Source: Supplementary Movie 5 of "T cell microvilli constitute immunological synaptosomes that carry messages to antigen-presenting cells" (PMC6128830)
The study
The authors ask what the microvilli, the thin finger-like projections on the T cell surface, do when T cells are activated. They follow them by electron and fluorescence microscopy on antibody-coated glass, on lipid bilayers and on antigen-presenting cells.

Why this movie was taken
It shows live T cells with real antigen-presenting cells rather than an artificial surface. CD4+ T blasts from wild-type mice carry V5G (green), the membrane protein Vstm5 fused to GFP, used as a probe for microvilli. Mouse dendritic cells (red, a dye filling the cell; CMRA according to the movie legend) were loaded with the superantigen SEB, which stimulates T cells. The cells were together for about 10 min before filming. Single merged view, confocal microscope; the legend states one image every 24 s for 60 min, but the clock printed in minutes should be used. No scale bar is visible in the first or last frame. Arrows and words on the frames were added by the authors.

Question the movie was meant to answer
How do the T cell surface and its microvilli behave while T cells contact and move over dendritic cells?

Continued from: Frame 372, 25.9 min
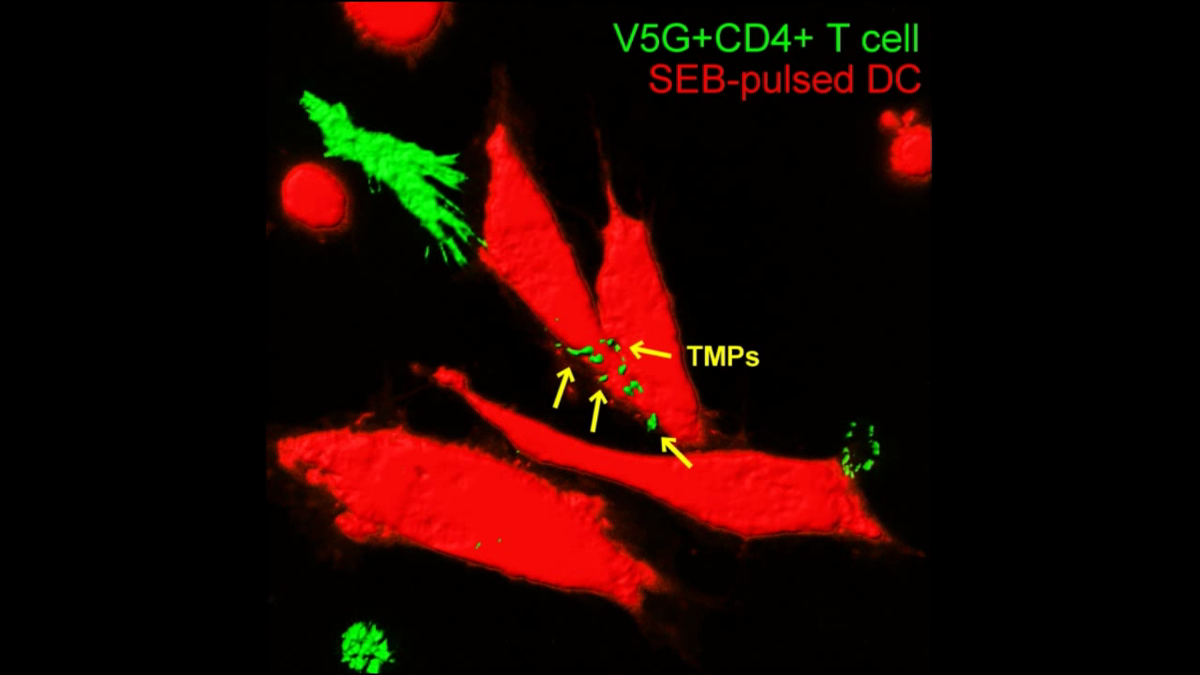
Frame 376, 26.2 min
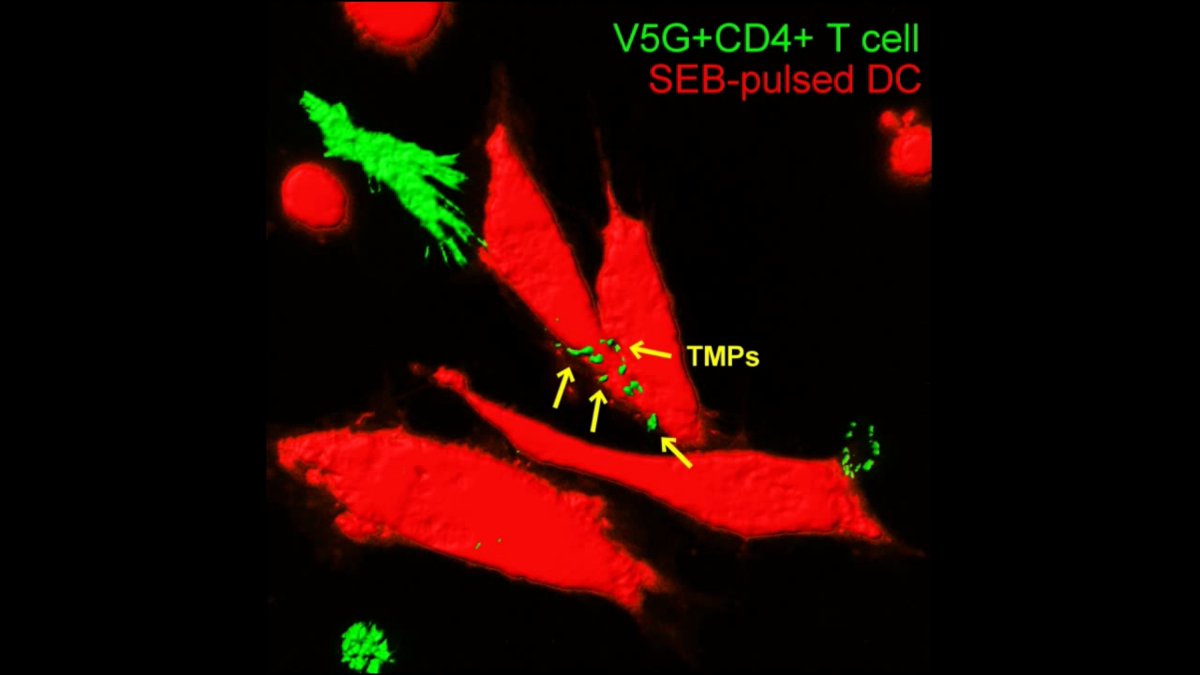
The T cell and dendritic cells show no change here: every process, V5G particle and dendritic cell outline is identical, with no clock running, so this is still the held surface rendering of the 24.74 min moment. It adds no evidence on whether the deposits persist, move or are taken up, or on whether the T cell lets go of its last hold.

The rendering does raise the question of which dendritic cell received the membrane. Several particles lie over the shared base of the two elongated cells or toward the right-hand one, and the dye shows no clear boundary there, so either or both may have received it. That would fit a T cell that was wedged between them and pulled away while its tethers were anchored on both, though this remains a guess. The conclusion that T cell membrane was left behind still rests on the earlier live sequence of strands breaking into lasting spots.

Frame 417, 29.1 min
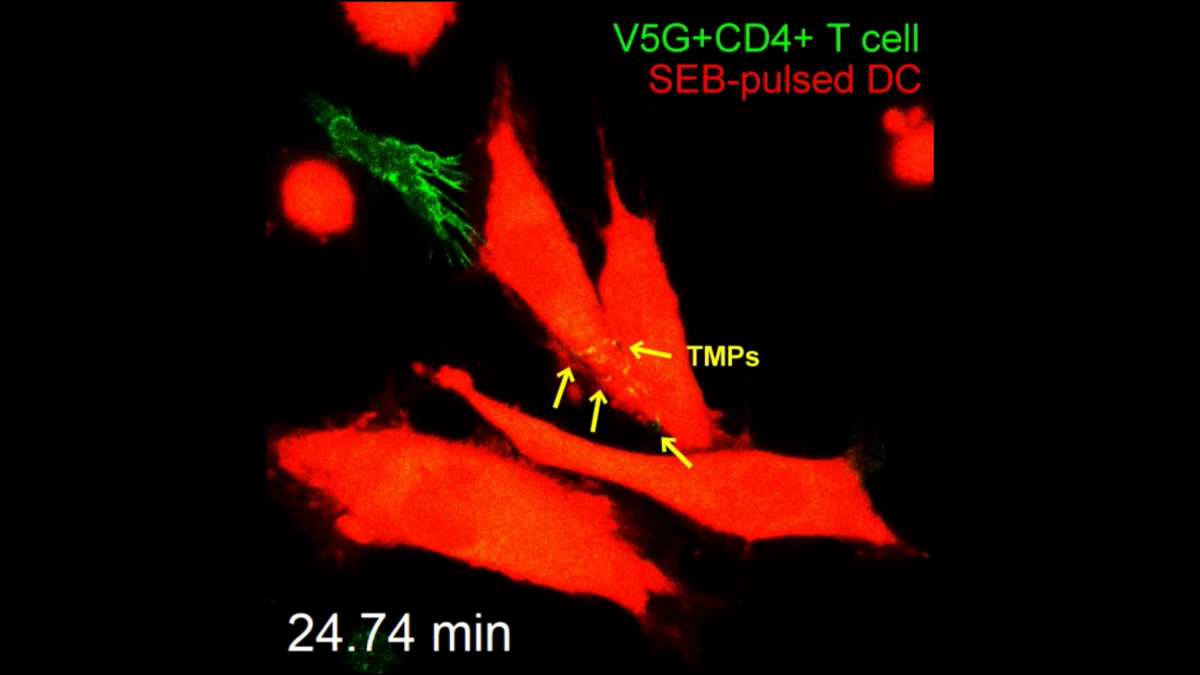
The T cell and dendritic cells have not moved on: the clock is back at 24.74 min, confirming that the solid-looking surfaces were a redrawing of this moment. Any persistence, uptake or release of the deposits after it remains untested.

The original signal shows what the redrawing changed. V5G outlines the T cell's edges and processes around a dimmer interior, as expected for a membrane protein, and its front is a ring-like knob with a faint fringe rather than a solid tip. The left dendritic cell also has a faint veil of dye along its upper flank, near the tips of the upper rear processes, so those tips may still meet thin dendritic cell membrane that the redrawing erased.

The deposited V5G is finer and fainter than the drawn particles, so their size should not be trusted. The lowest piece lies at a dye-poor edge, probably on the dendritic cell's margin or just outside it.

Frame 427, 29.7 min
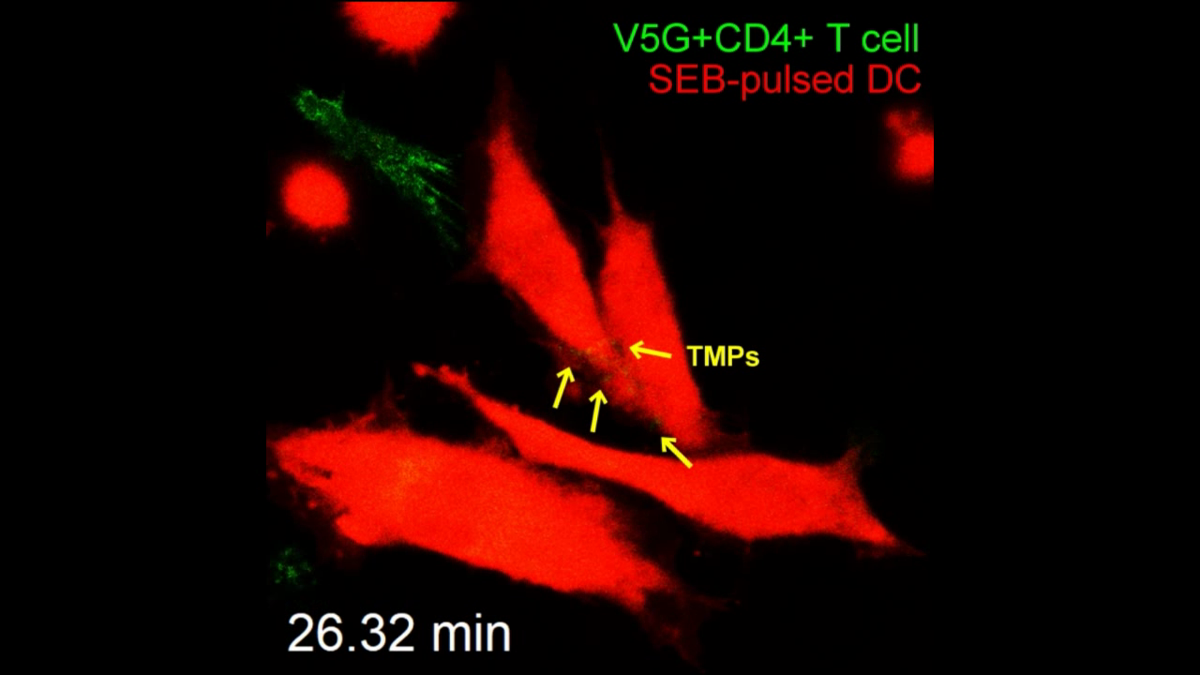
The T cell is starting to pull ahead again after its stall, while most of its rear stays held. Between 24.74 and 26.32 min the front re-extends into the space where only a faint fringe had been and ends as a small ruffled lobe. The body narrows behind it, and through 25.92 min most rear tips shift little, so actin protrusion is probably stretching the cell against its remaining tethers.

The deposited V5G keeps its place beside the dendritic cells through 25.92 min, with no sign of retrieval by the T cell. By 26.32 min the deposits and rear processes look weaker, but both cell types dim and blur together and the round dendritic cells look smaller. A focus shift is therefore likelier than uptake, loss or tether release.

One of the two faint V5G patches, a speckled disc, travels about its own width in 1.6 min past the thin outer edge of the large lowermost dendritic cell, so it is probably another crawling T cell rather than a fragment. The other stays at the tip of the neighbouring elongated cell.

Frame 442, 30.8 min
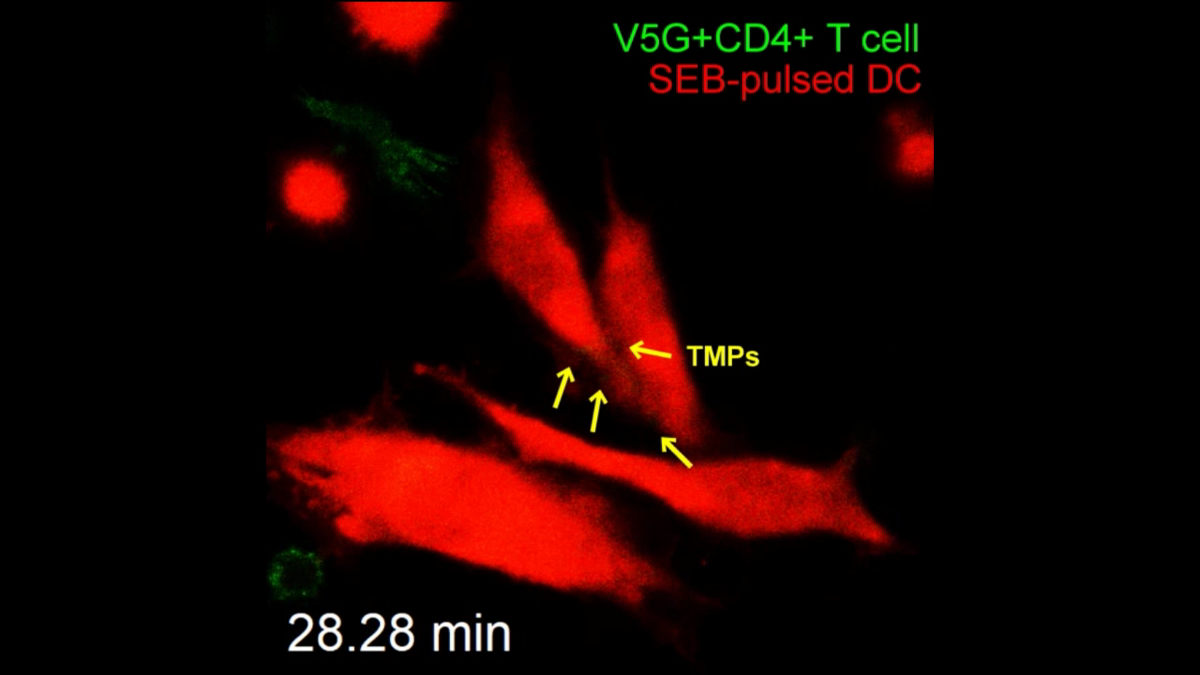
The T cell has stalled again: its front narrows without gaining ground, and the tip stays about where it was at 26.32 min, so the re-extension was not sustained. The body's side margin also draws away from the round dendritic cell. At 27.10 min a small lobe reaches that cell's rim; by 27.89 only an isolated V5G foot is left beside it, probably membrane still anchored there while the body pulls back.

At the other end, the longest rear processes beside the left dendritic cell are crisp at 27.10 min, reduced to faint blurred traces at 27.50 and 27.89, and unseen at 28.28. Dendritic cell edges soften over the same interval, so I cannot tell release from loss of focus; the upper processes remain.

The T cell deposits brighten in place at 27.10 min and are still there, weaker, at 27.50 and 27.89, which supports a focus shift rather than loss at 26.32. They nearly vanish at 28.28 as the flatter dendritic cells blur and dim too, so this does not show uptake.

The neighbouring T cell changes from a speckled patch to a V5G ring around a dim interior. The plane has probably risen from its basal membrane to its body, confirming an intact cell.

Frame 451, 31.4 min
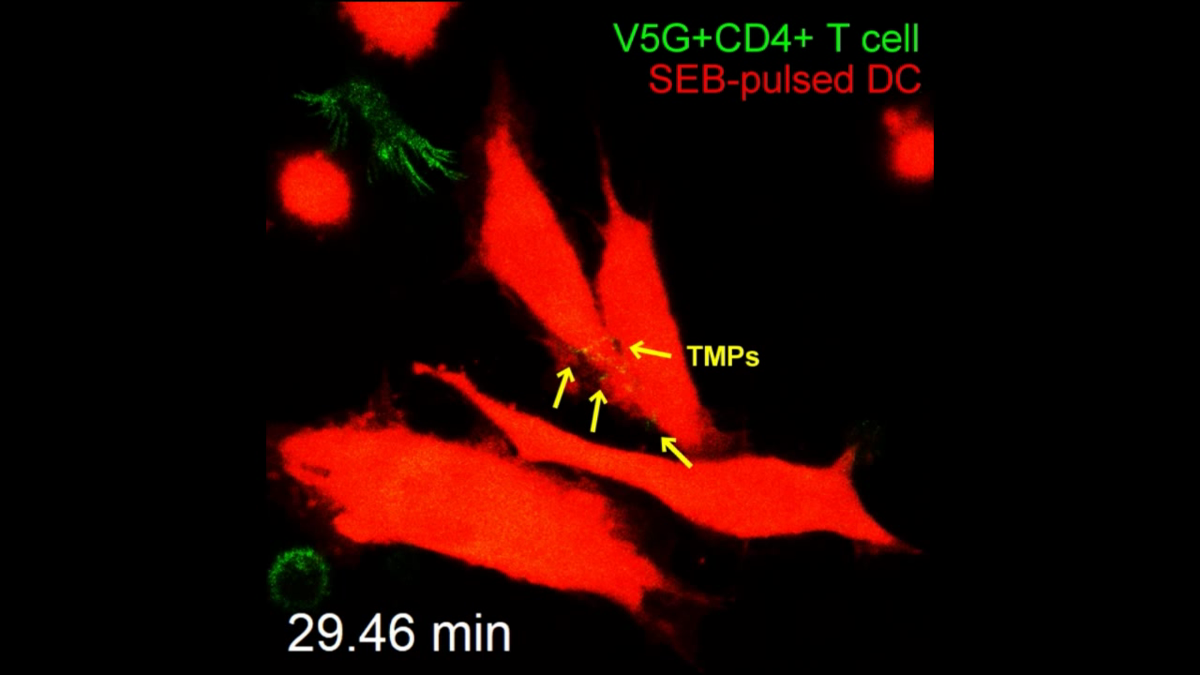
The T cell is bowing away from the round dendritic cell while both its ends stay held. Its middle arches outward by 28.67 min, and by 29.46 a spray of thin processes runs from behind the unmoved front tip toward the round cell, the closest ending at or near its rim. The processes span the space the body margin has vacated and converge where the V5G foot was, so they are probably retraction fibres pulled out as the margin withdrew, though some could simply have been out of focus. Its grip on that cell is thus again a set of fine tethers rather than a broad contact.

At the rear, a second fringe of short processes has also been uncovered. The longest former strands beside the left dendritic cell do not return in the sharp image at 29.46 min, so they have let go, shortened, or thinned below detection.

The membrane left on the dendritic cells is still there: V5G spots begin to return at the same sites by 29.07 min and sharpen at 29.46, as the flat dendritic cells regain crisp edges. Their near-disappearance was therefore a focus change, not uptake, and the deposits have now lasted about 18 min. Because they sharpen with the T cell's fine processes and the spread dendritic cell margins, they probably lie low, near the substrate.

The neighbouring T cell remains a ring after refocusing, so it has probably rounded up.

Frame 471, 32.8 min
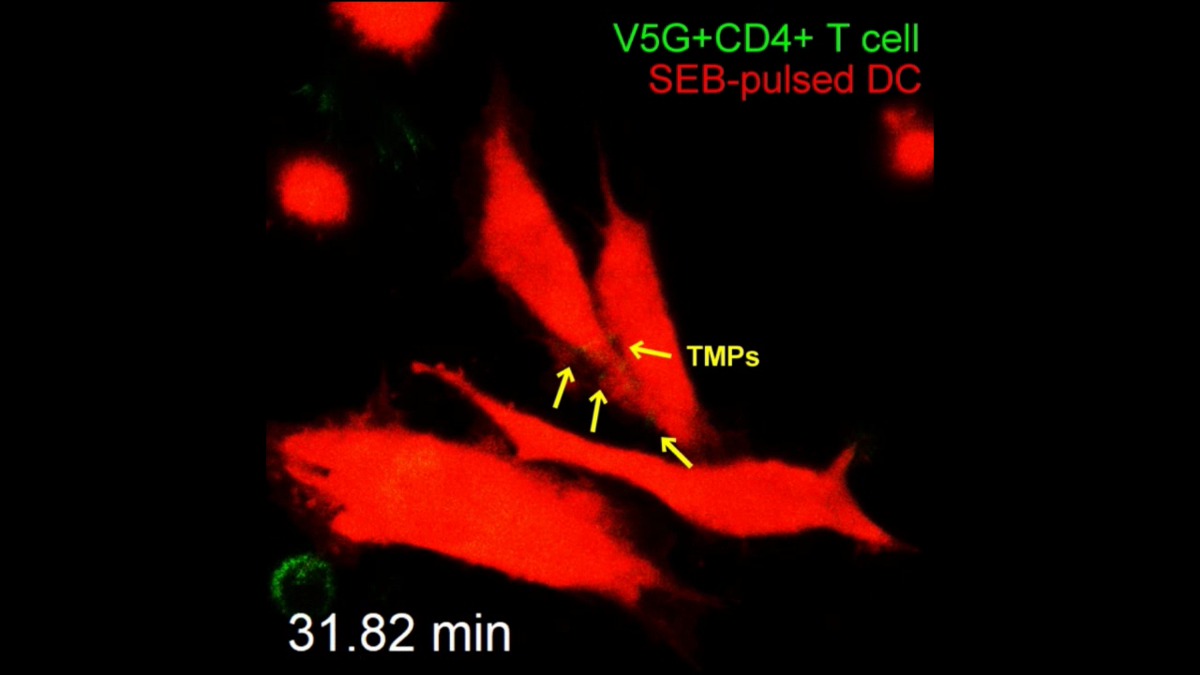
The T cell first stays roughly in place and shifts its grip on the left dendritic cell, then its body leaves the imaged plane. By 30.25 min its upper rear processes have drawn back from that cell's flank and do not recover by 31.03. A lower one does the opposite: at 29.85 a hair-thin V5G thread runs from its tip toward the flank, and by 30.64 to 31.03 bright V5G extends much farther along that path, with a faint end close to the dendritic cell's veil. So a very thin tether may have survived unseen and then filled with membrane, although fresh growth along the same line is possible. The front gains no ground, and its fine processes still point to the round dendritic cell.

The membrane left on the dendritic cells holds its pattern through 31.03 min, more than 19 min after the strands broke. It shifts only together with the cells beneath it, with no independent movement to suggest transport. This fits firmly attached fragments, although internalised pieces that stay put would look the same.

After 31.03 min the deposits fade as the dendritic cells dim and blur, again probably a focus shift. The T cell nearly vanishes, however, whereas its body stayed clear in a similar blur at 26.32 min. The body has therefore probably also moved out of the plane or thinned, while the rounded neighbouring T cell remains visible.

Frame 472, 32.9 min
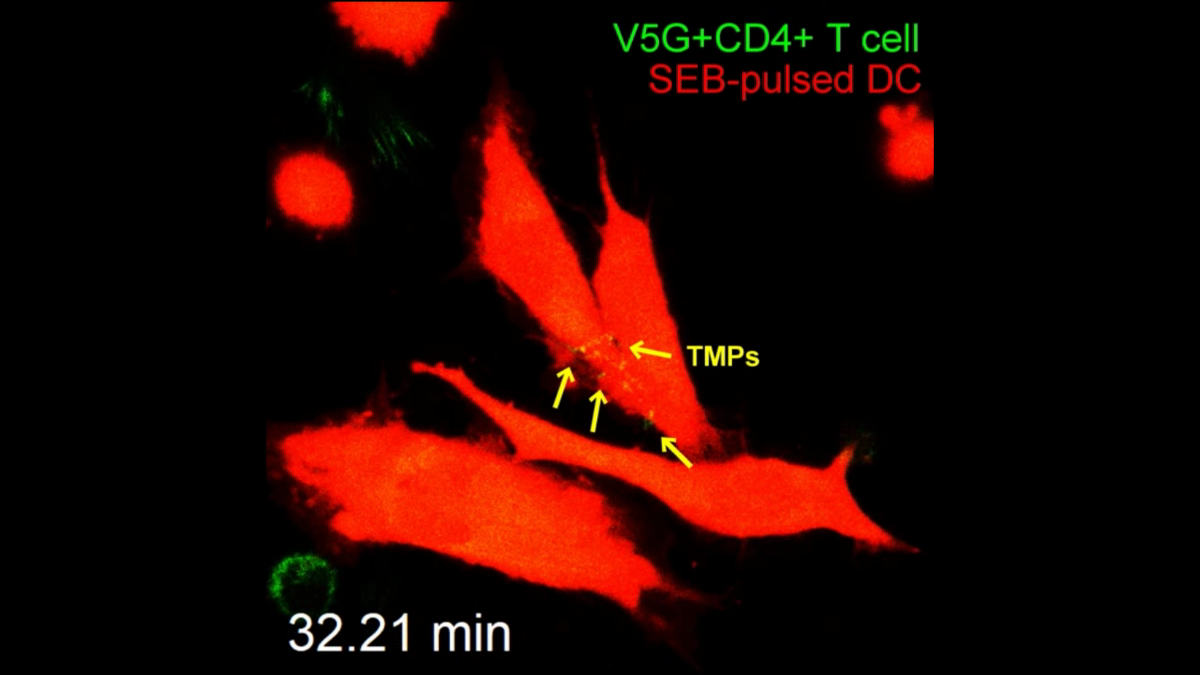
The membrane the T cell left behind is still on the dendritic cells: within 0.39 min the V5G spots reappear at the same sites as the dendritic cell margins and thin extensions sharpen. Their fading was therefore again a focus change, not uptake. They have now lasted about 20 min since the strands broke, without visible drift against the cells, although stationary internalised pieces would look the same.

Most of the T cell does not come back with them. It reappears only as a bright knot at its front, with a few short processes toward the round dendritic cell, and a separate spray of parallel strands at its rear, pointing toward the left dendritic cell. No outlined body joins them, and the cell's V5G in the plane is only about a fifth of what it was at 31.03 min, although dendritic cell edges are just as sharp. Focus alone therefore does not explain the loss. The body has probably lifted or rounded up above low, still-adherent processes, though a body drawn out very thin is also possible.

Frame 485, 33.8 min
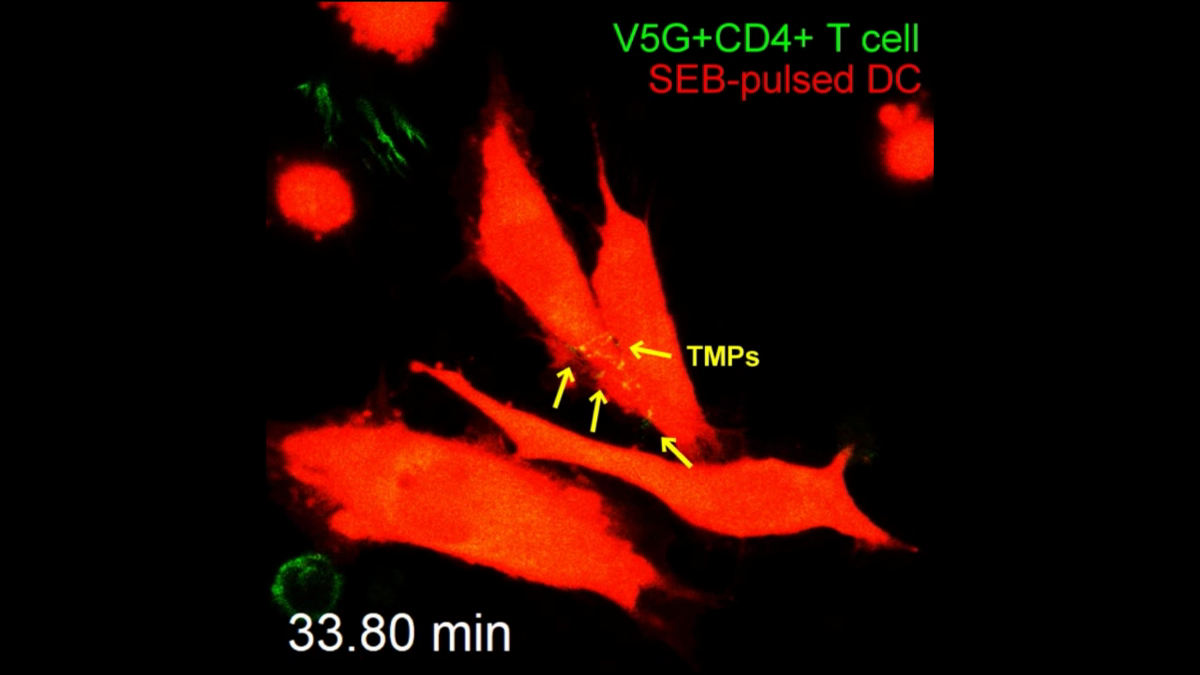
The T cell is gathering its low-lying membrane into fewer, thicker strands while its rear stays anchored. The many faint parallel processes at the rear thin out by 33.01 min, then a bright central strand appears by 33.41 and by 33.80 has become kinked and broader, with another beside it. The farthest tips toward the left dendritic cell barely shift, so neighbouring tethers may be bundling, or membrane folding along them as tension drops. The front knot also brightens and puts out a short hooked process, while a longer one still runs toward the round dendritic cell, without clear advance. Dendritic cell margins stay sharp and the deposits hold steady, so a general focus shift is unlikely, though the T cell's underside could be settling into the plane. Its body is still not outlined.

The deposits keep their pattern about 22 min after the strands broke. The rounded neighbouring T cell enlarges slightly and shows V5G inside its ring, which could be internal membrane or surface folds; one plane cannot distinguish them.

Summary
SEB links MHC class II on dendritic cells to T cell receptors, and V5G shows how the T cell's membrane behaves as it crawls among them. At 0 min the T cell is wedged between two dendritic cells, with fine strands spread over them. It squeezes out by about 9 min, led by changing, probably actin-driven, ruffles. Its rear processes lengthen while many tips stay put, so most are probably anchored membrane under tension, although a rear lobe briefly spreads among them near 7 min. One strand pulls back by 9.04 min leaving a V5G spot, and others break into spots by 11.4 to 11.8 min. The T cell holds a round dendritic cell from 13.75 to about 17.3 min, shifting it as it slides along, and touches it again at 21.99. It then stalls, held at both ends by fine processes. The spots keep their pattern to 33.80 min, about 22 min, despite fading during probable focus shifts. The held and redrawn images at 24.74 min add no time. After 31.03 min the T cell's body leaves the plane and only low strands and a front knot remain.

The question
The movie answers the question partly. It shows clearly that the T cell remains motile and reshapes its surface, trailing fine processes from contact sites (2 to 6 min, 14.54 min, 29.46 min). The breaking of strands by 11.79 min, and spots persisting at 24.74, 29.46 and 33.80 min far from the T cell body, strongly support T cell membrane being left on dendritic cells. Because 28.28 min is defocused, the fading there does not count against this. The movie does not resolve single microvilli, prove that the particles come from microvilli, or show receptors, signalling or uptake. Essentially one T cell is followed, without an SEB-free control.

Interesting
1. The T cell left lasting spots mainly where it had been wedged, with little clear V5G on the round dendritic cell or upper flank. Longer contact or stronger adhesion may favour breakage. I am moderately sure of the pattern, less of the cause; volumetric imaging with timed contacts and LFA-1 blockade would test it.

2. The T cell did not arrest, leaving the round dendritic cell within five minutes and touching it only briefly or by fine processes later. It may lack an SEB-reactive Vβ, or may crawl while signalling: in other work most resting T cell subsets stay motile on stimulatory surfaces, and such cells shed receptor-rich vesicles in a trail [PMC5775504]. In the paper's companion film under the same conditions, another T cell stays within about two body lengths for 40 min, so behaviour varies. Calcium imaging with Vβ staining, with and without SEB, would separate these.

3. The T cell formed a side tuft whose tips met no visible dendritic cell (9.83 min). Tethering may therefore need only substrate adhesion, not antigen. I am unsure, because a dendritic cell spur lay at the tuft's base and thin veils can be missed. A dendritic cell membrane label, with integrin blockade or SEB-free cultures, would show whether antigen is needed for tethering and for membrane deposition.

